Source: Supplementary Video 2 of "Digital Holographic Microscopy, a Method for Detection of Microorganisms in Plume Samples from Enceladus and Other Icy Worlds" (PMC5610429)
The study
The authors test an off-axis digital holographic microscope, which records a volume 0.8 mm deep without dyes or moving parts, as a way to find microbes in dilute liquid samples. They use laboratory bacterial cultures and two natural samples from the Canadian High Arctic.

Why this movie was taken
It belongs to the tests on natural samples. Judging by file name and text, it shows englacial ice from White Glacier, Axel Heiberg Island, thawed at 4°C, concentrated 50-fold by filtration and imaged before any growth medium was added (the file's own caption does not confirm this). The community is natural and unidentified. There is no stain: grey levels are probably a median-subtracted amplitude reconstruction at 405 nm of one focal plane, as in the matching figure. Objects away from that plane appear as rings. Single panel, scale bar 30 µm. No clock is printed, and the frame interval is not stated for this sample.

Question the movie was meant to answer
What objects are present in the melted ice, and how, if at all, does each one move?

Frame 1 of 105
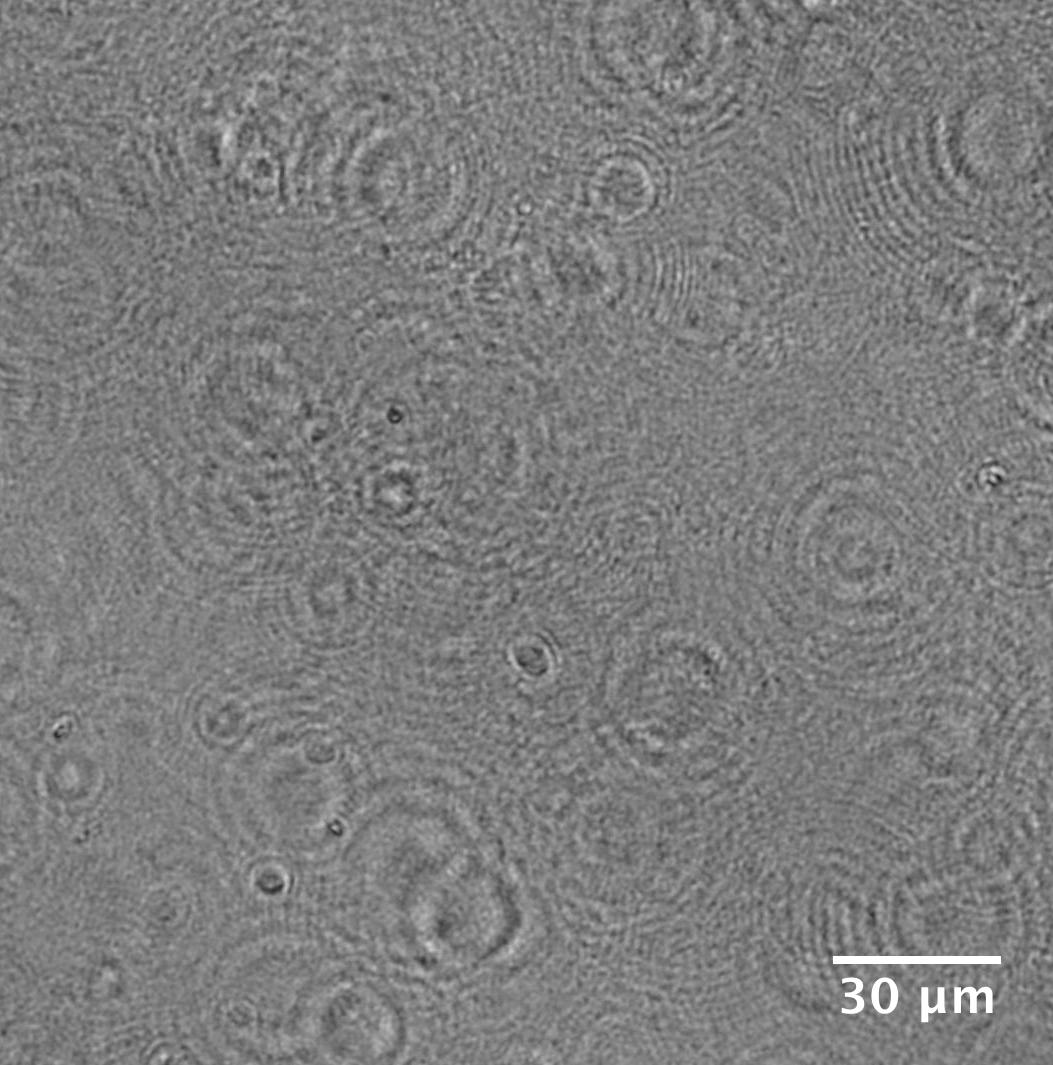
The system is a natural microbial community, probably released from glacier ice: bacteria and perhaps larger cells, suspended among mineral dust and debris. In glacier ice, cells can persist in veins of salty liquid between crystals. Near-surface ice from White Glacier itself held about 50,000 cells per millilitre in another study, of which only 0.5% stained as live (PMC13184969). Thawing returns them to open water, where a cell with intact flagella and enough ion-motive force could swim. No growth medium has been added, so any swimming would have to run on reserves or on scarce nutrients in the melt.

Movement is the test here. Heat alone shifts a micrometre-sized cell or grain by roughly half a micrometre to a micrometre in one second in cold water, and more slowly after that because the shifts partly cancel; flow carries neighbours together. A swimmer should instead cover many body lengths on a path its neighbours do not share.

At this moment the suspension holds a few compact bodies about 2–3 µm across near the focal plane, of a size that fits single cells or mineral grains. Many more particles lie at other depths, seen as ring patterns whose width reflects defocus, not body size. Nothing shows division or flagella, and one frame cannot separate living from inert, so motility is still unknown.

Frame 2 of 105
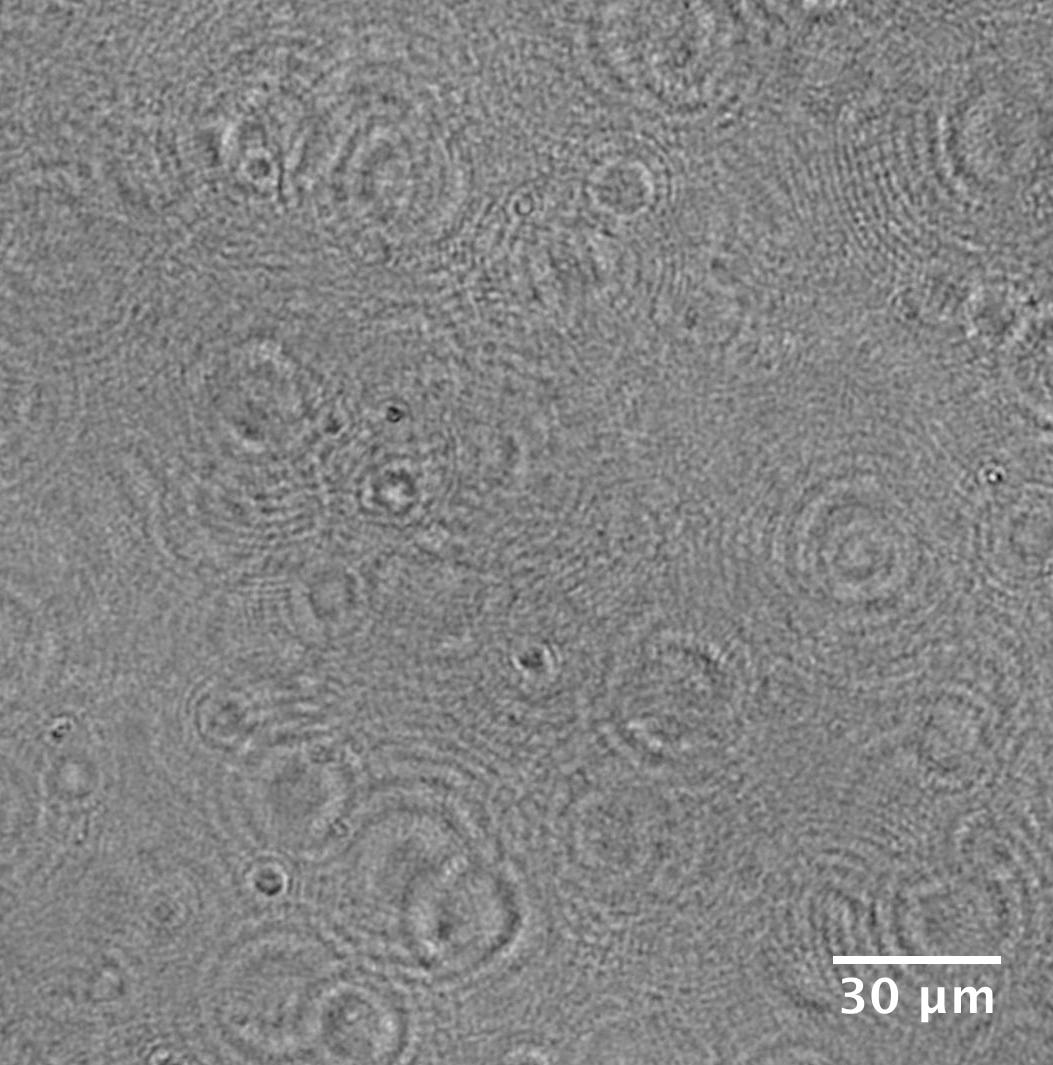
Most of the community is staying in place, so over this one interval thermal jostling is enough to explain what most resolved bodies do. Several compact bodies keep their positions to within about half a micrometre to a micrometre, and their small shifts share no direction, so bulk flow across the field is weak.

The clearer change is in how some bodies appear. One near the centre goes from a ringed outline to a dark, irregular core, another in the lower left loses most of its contrast, and a small bright spot in the upper part opens into a ring. These bodies have probably moved slightly in depth or, if they are not round, turned. Brownian motion could do either, and dense mineral grains would also sink.

One body may be travelling. A faint dark body left of centre gains contrast and lies about 3 µm from where a similar trace stood in the first frame, while the sharp body near it does not move. Overlapping rings make the match uncertain, and a single step of unknown duration cannot show swimming.

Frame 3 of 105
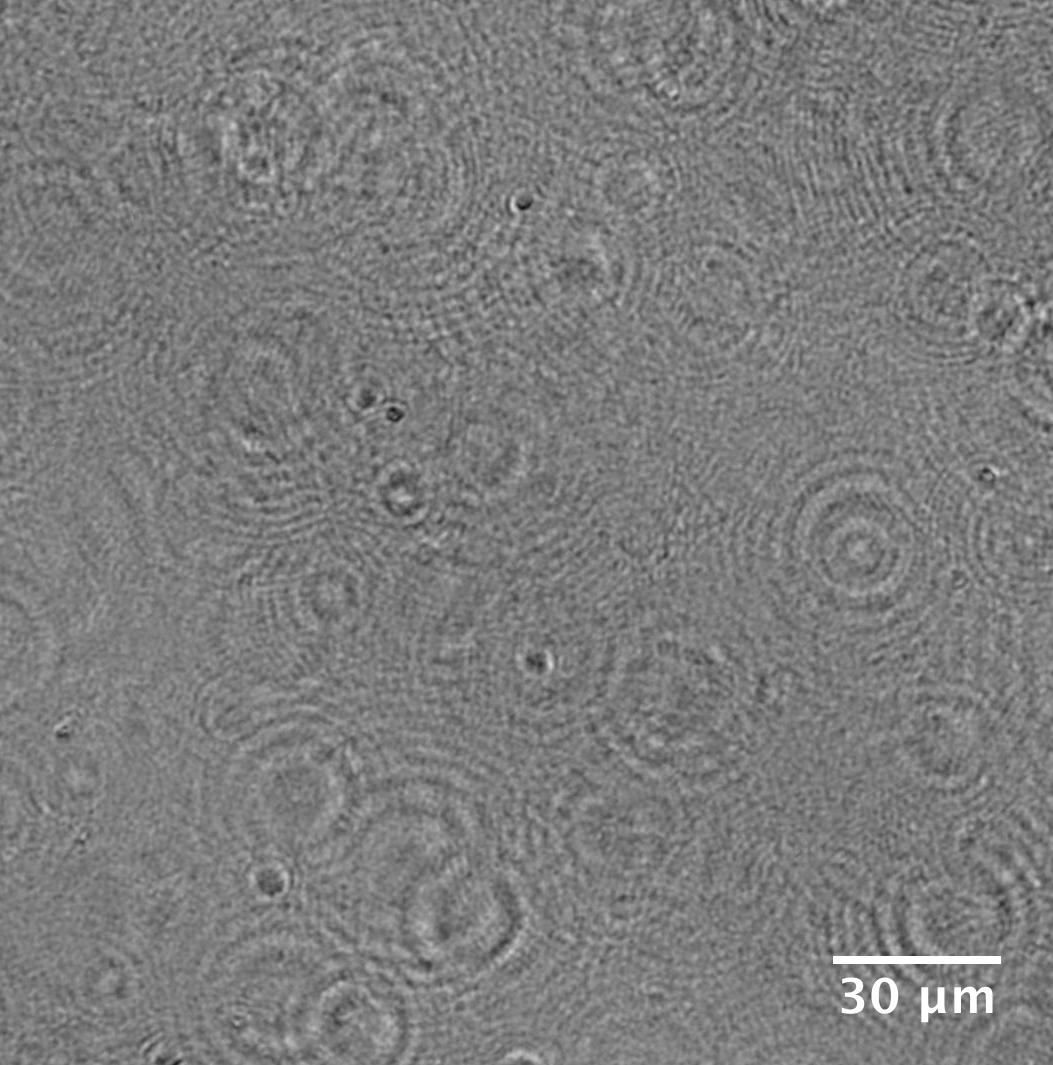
Most of the community is still only jostling: the compact bodies near the centre, in the lower left and at both sides keep their places to within about 1–1.5 µm. The sharp dark body left of centre, present since the first frame, does not move measurably.

One body in the upper part turns from a faint small ring into a dark, sharp core with little sideways movement. It has probably shifted slightly in depth or turned, which diffusion can do whether it is a cell or a mineral grain.

The best candidate for active movement is the fainter body that gained contrast last frame. It now lies beside the sharp one, about 8 µm from where it was and farther along the same line, while its neighbour stayed put, as a swimmer would. The step is more than twice the one before, but ring patterns across the whole field also rearrange abruptly here, so recording time was probably lost between these images; a burst of speed need not be invoked. Two particles changing focus would look alike, so it needs a continuing path.

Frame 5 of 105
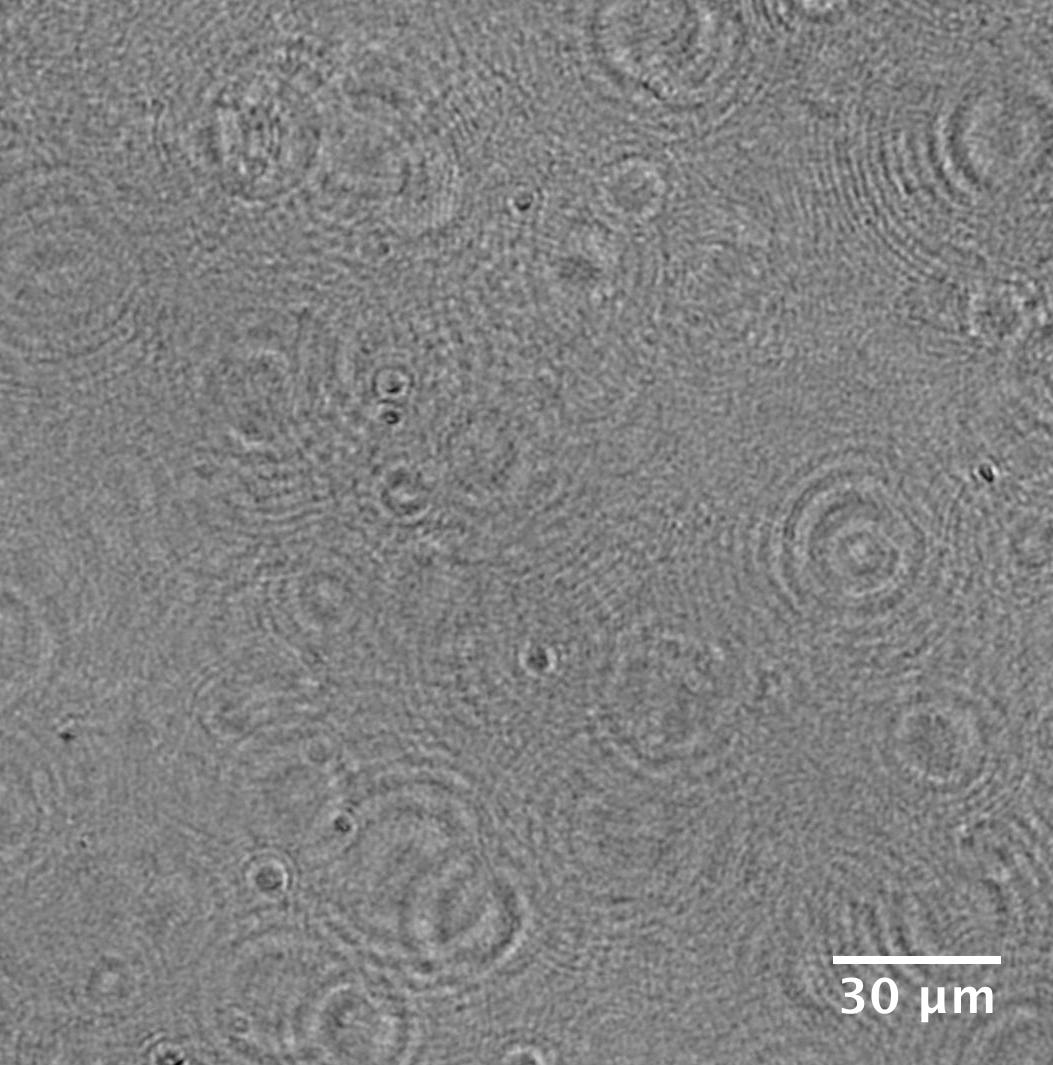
The strongest sign of active movement so far comes from the pair left of centre. The fainter body shifts about 2 µm and then over 3 µm more, passing round its sharper neighbour, which stays within about 0.6 µm of its place. Flow would carry both together, and two large steps in a similar direction are less expected from diffusion. A slow swimmer driven by flagella is therefore plausible, running on whatever energy it kept through freezing. The body also gains a bright ring, so it probably moved in depth too. A small, freely diffusing particle, or a focus change displacing the apparent centre, remains possible, and without the frame interval its speed is unknown.

Most resolved bodies still only jostle. A dark spot sharpens in the lower left with little sideways movement, better explained by a body drifting into focus than by a swimmer crossing the plane. Some distant ring patterns strengthen while others fade, probably through changes in depth or orientation, which alone do not show life.

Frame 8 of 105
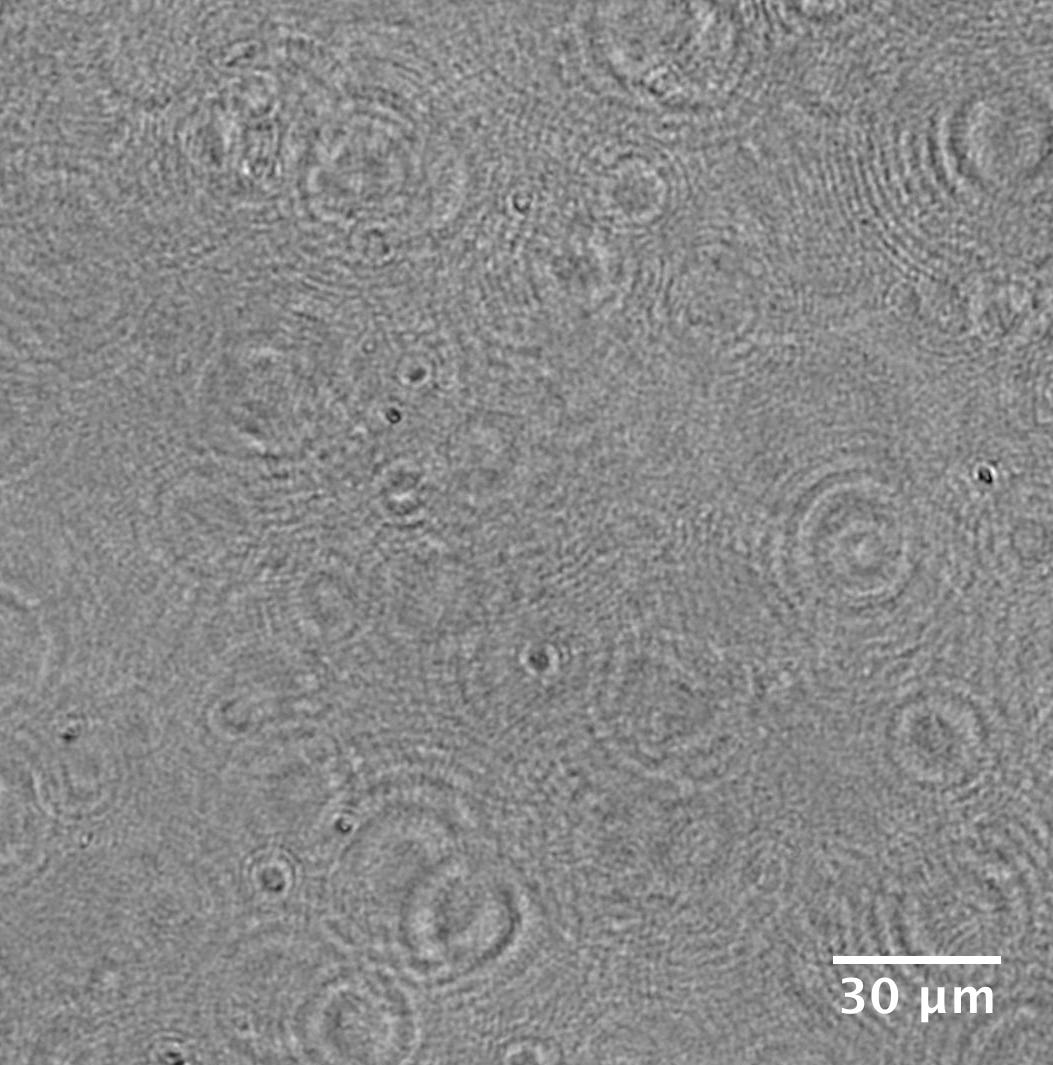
The fainter body left of centre keeps travelling, which strengthens the case that this community includes at least one living swimmer. It moves about 5 µm further, in two successive steps to the upper right, while the sharp body beside it stays within about 0.5 µm, so local flow cannot explain the separation. Its heading has bent since it passed that neighbour but has not reversed, as might be expected of a slow cell pushed by flagella while being turned by rotational diffusion. It stays close to focus, so a focus artefact is now less likely; a small, freely diffusing grain is not excluded.

A second small body, higher up, drifts about 2 µm the opposite way and opens into a ring as it leaves focus. That is too short a path to call swimming. Most other compact bodies only jostle, as dormant cells or mineral grains would. Ring patterns in the upper left rearrange, and a new one appears in the lower left, so out-of-focus particles are moving too, but by an unknown cause.

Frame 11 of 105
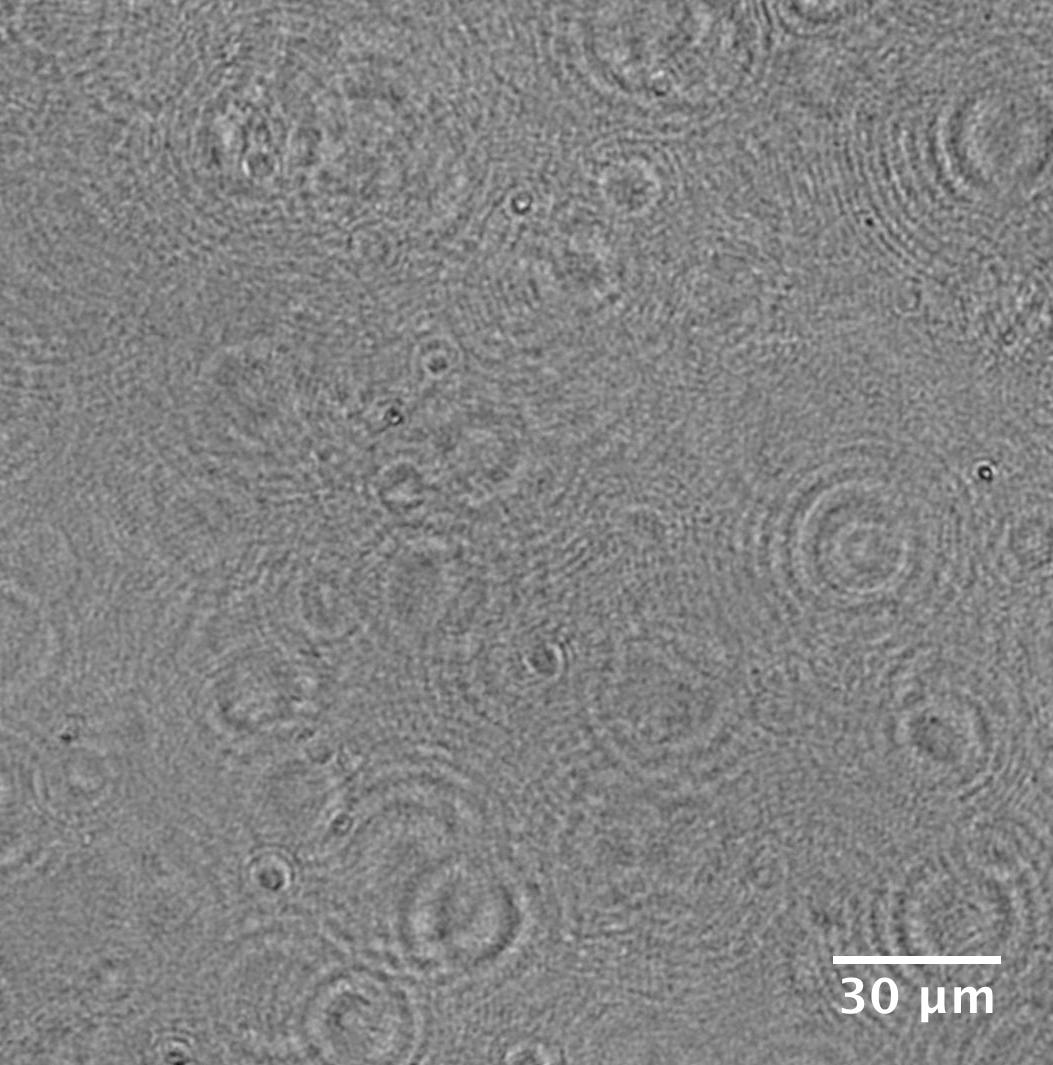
The likely swimmer is still advancing at close to its earlier pace, and is beginning to leave the focal plane. The body left of centre travels about 4 µm while its sharp neighbour moves less than 0.5 µm. Frame 10 only repeats frame 9, so this is two real steps of about 2 µm each, against about 2.3 µm each just before; the difference is within the scatter of single steps. Each step continues away from that neighbour, with the heading bending slightly further sideways. Its core softens and its ring widens, so part of its motion is probably now in depth. Slow flagellar swimming, gradually steered by rotational diffusion, remains the best fit. An unusually diffusive small particle is still possible.

The neighbour could be stuck or heavier, but large ring patterns at other depths, such as the one on the right, also keep their centres, arguing against general flow. The bodies near the centre and in the lower left change ring shape with little sideways travel, as slight sinking, tumbling or thermal motion would produce. They give no evidence of motility, though dormant cells would look the same.

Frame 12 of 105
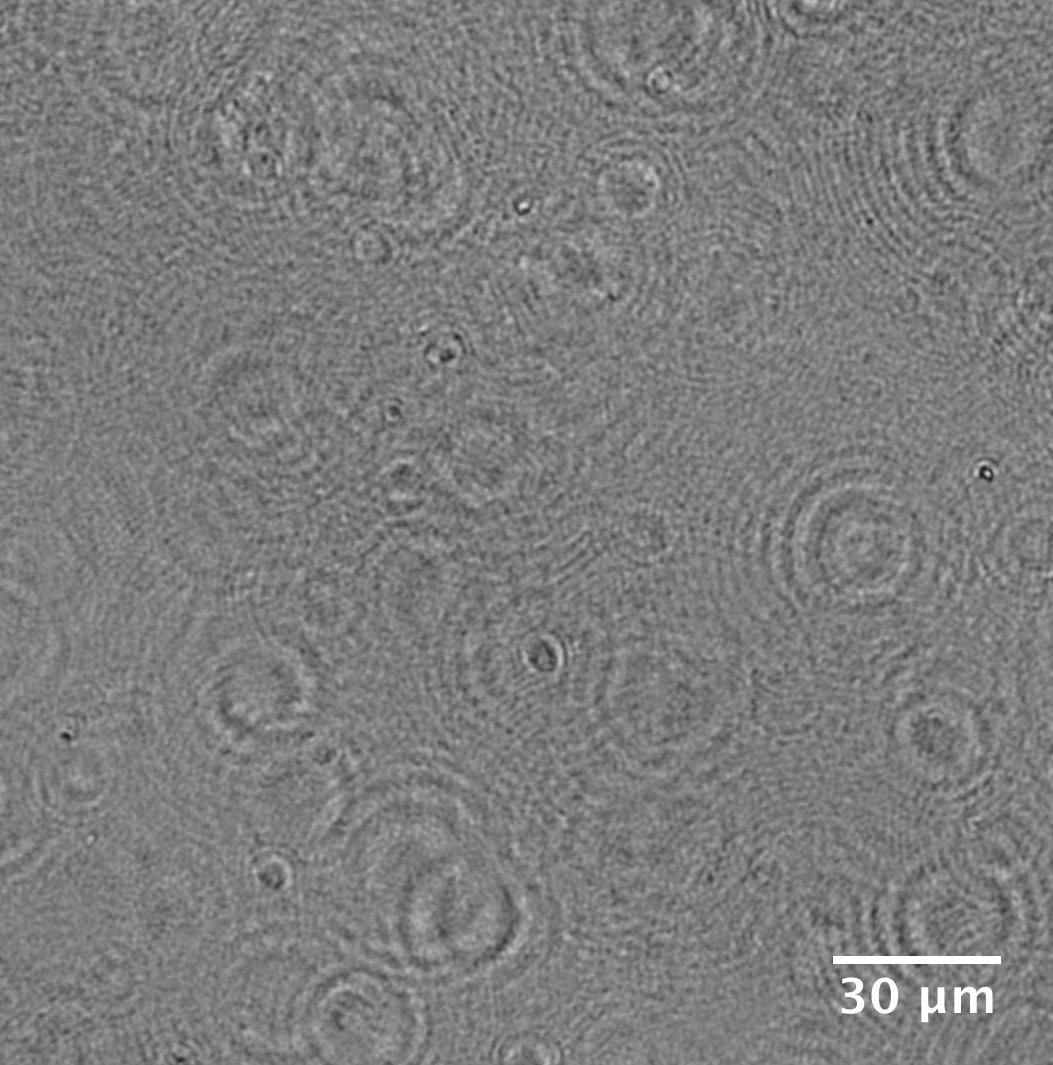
The likely swimmer keeps moving away from its neighbour, about 2 µm in this step, so it has not stopped. Its path turns back toward the top of the field, a modest change of heading that a slow flagellated cell could make through rotational diffusion; one step cannot separate that from thermal motion. Its soft core regains contrast and its ring becomes lopsided, with dark arcs on one side. The body has probably shifted in depth or turned, as an elongated cell might, although overlapping rings could add to this. My last note read it as leaving focus, but it is not receding steadily.

The neighbour shifts less than about 1 µm but dims sharply, so it has probably moved in depth or turned. That makes a particle firmly stuck to a surface less likely; thermal motion or sinking would suffice. Elsewhere, the compact bodies near the centre and right edge hold their places, still arguing against flow.

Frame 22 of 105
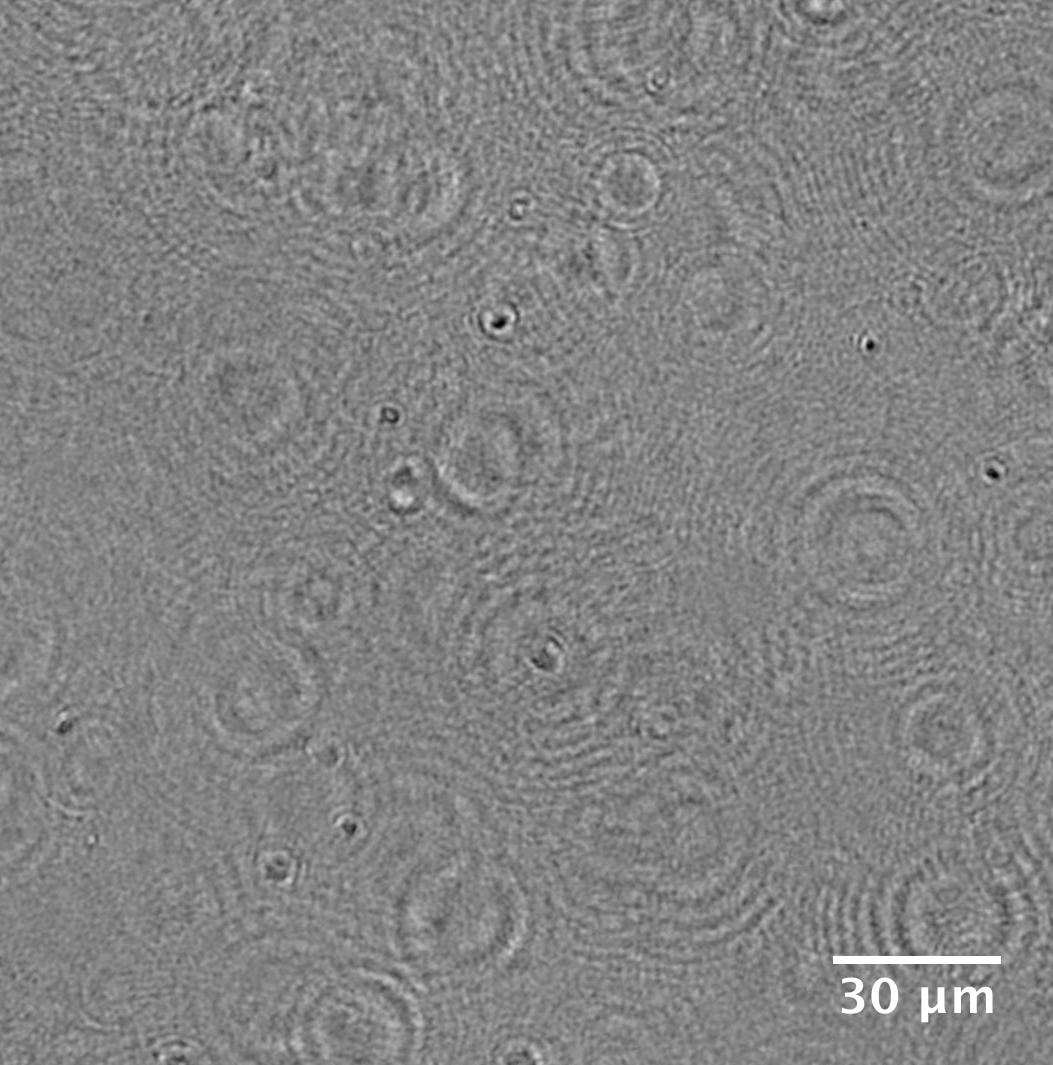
The likely swimmer keeps its course, making directed swimming by a living cell much the best explanation. Over ten frames it covers about 11 µm along a gently bending path away from its old neighbour, advancing in each part of the interval and never turning back. Three of those frames repeat the one before, so the pace is about 1.6 µm per new image. The neighbour ends only about 1 µm from its start. Diffusion could produce this difference only if the traveller's diffusion coefficient were roughly a hundred times higher, implausible for bodies of similar apparent size, so the highly diffusive grain I kept open is now unlikely. The cell dims midway, then sharpens again without pausing, so it probably dips in depth while swimming. Flagella remain an inference.

A dark spot appears at the upper right, and the lower-left one that had faded sharpens again, but each then stays in place. They probably drifted into focus. The remaining resolved bodies move at most about 2 µm, compatible with thermal motion and with either dormant cells or mineral grains.

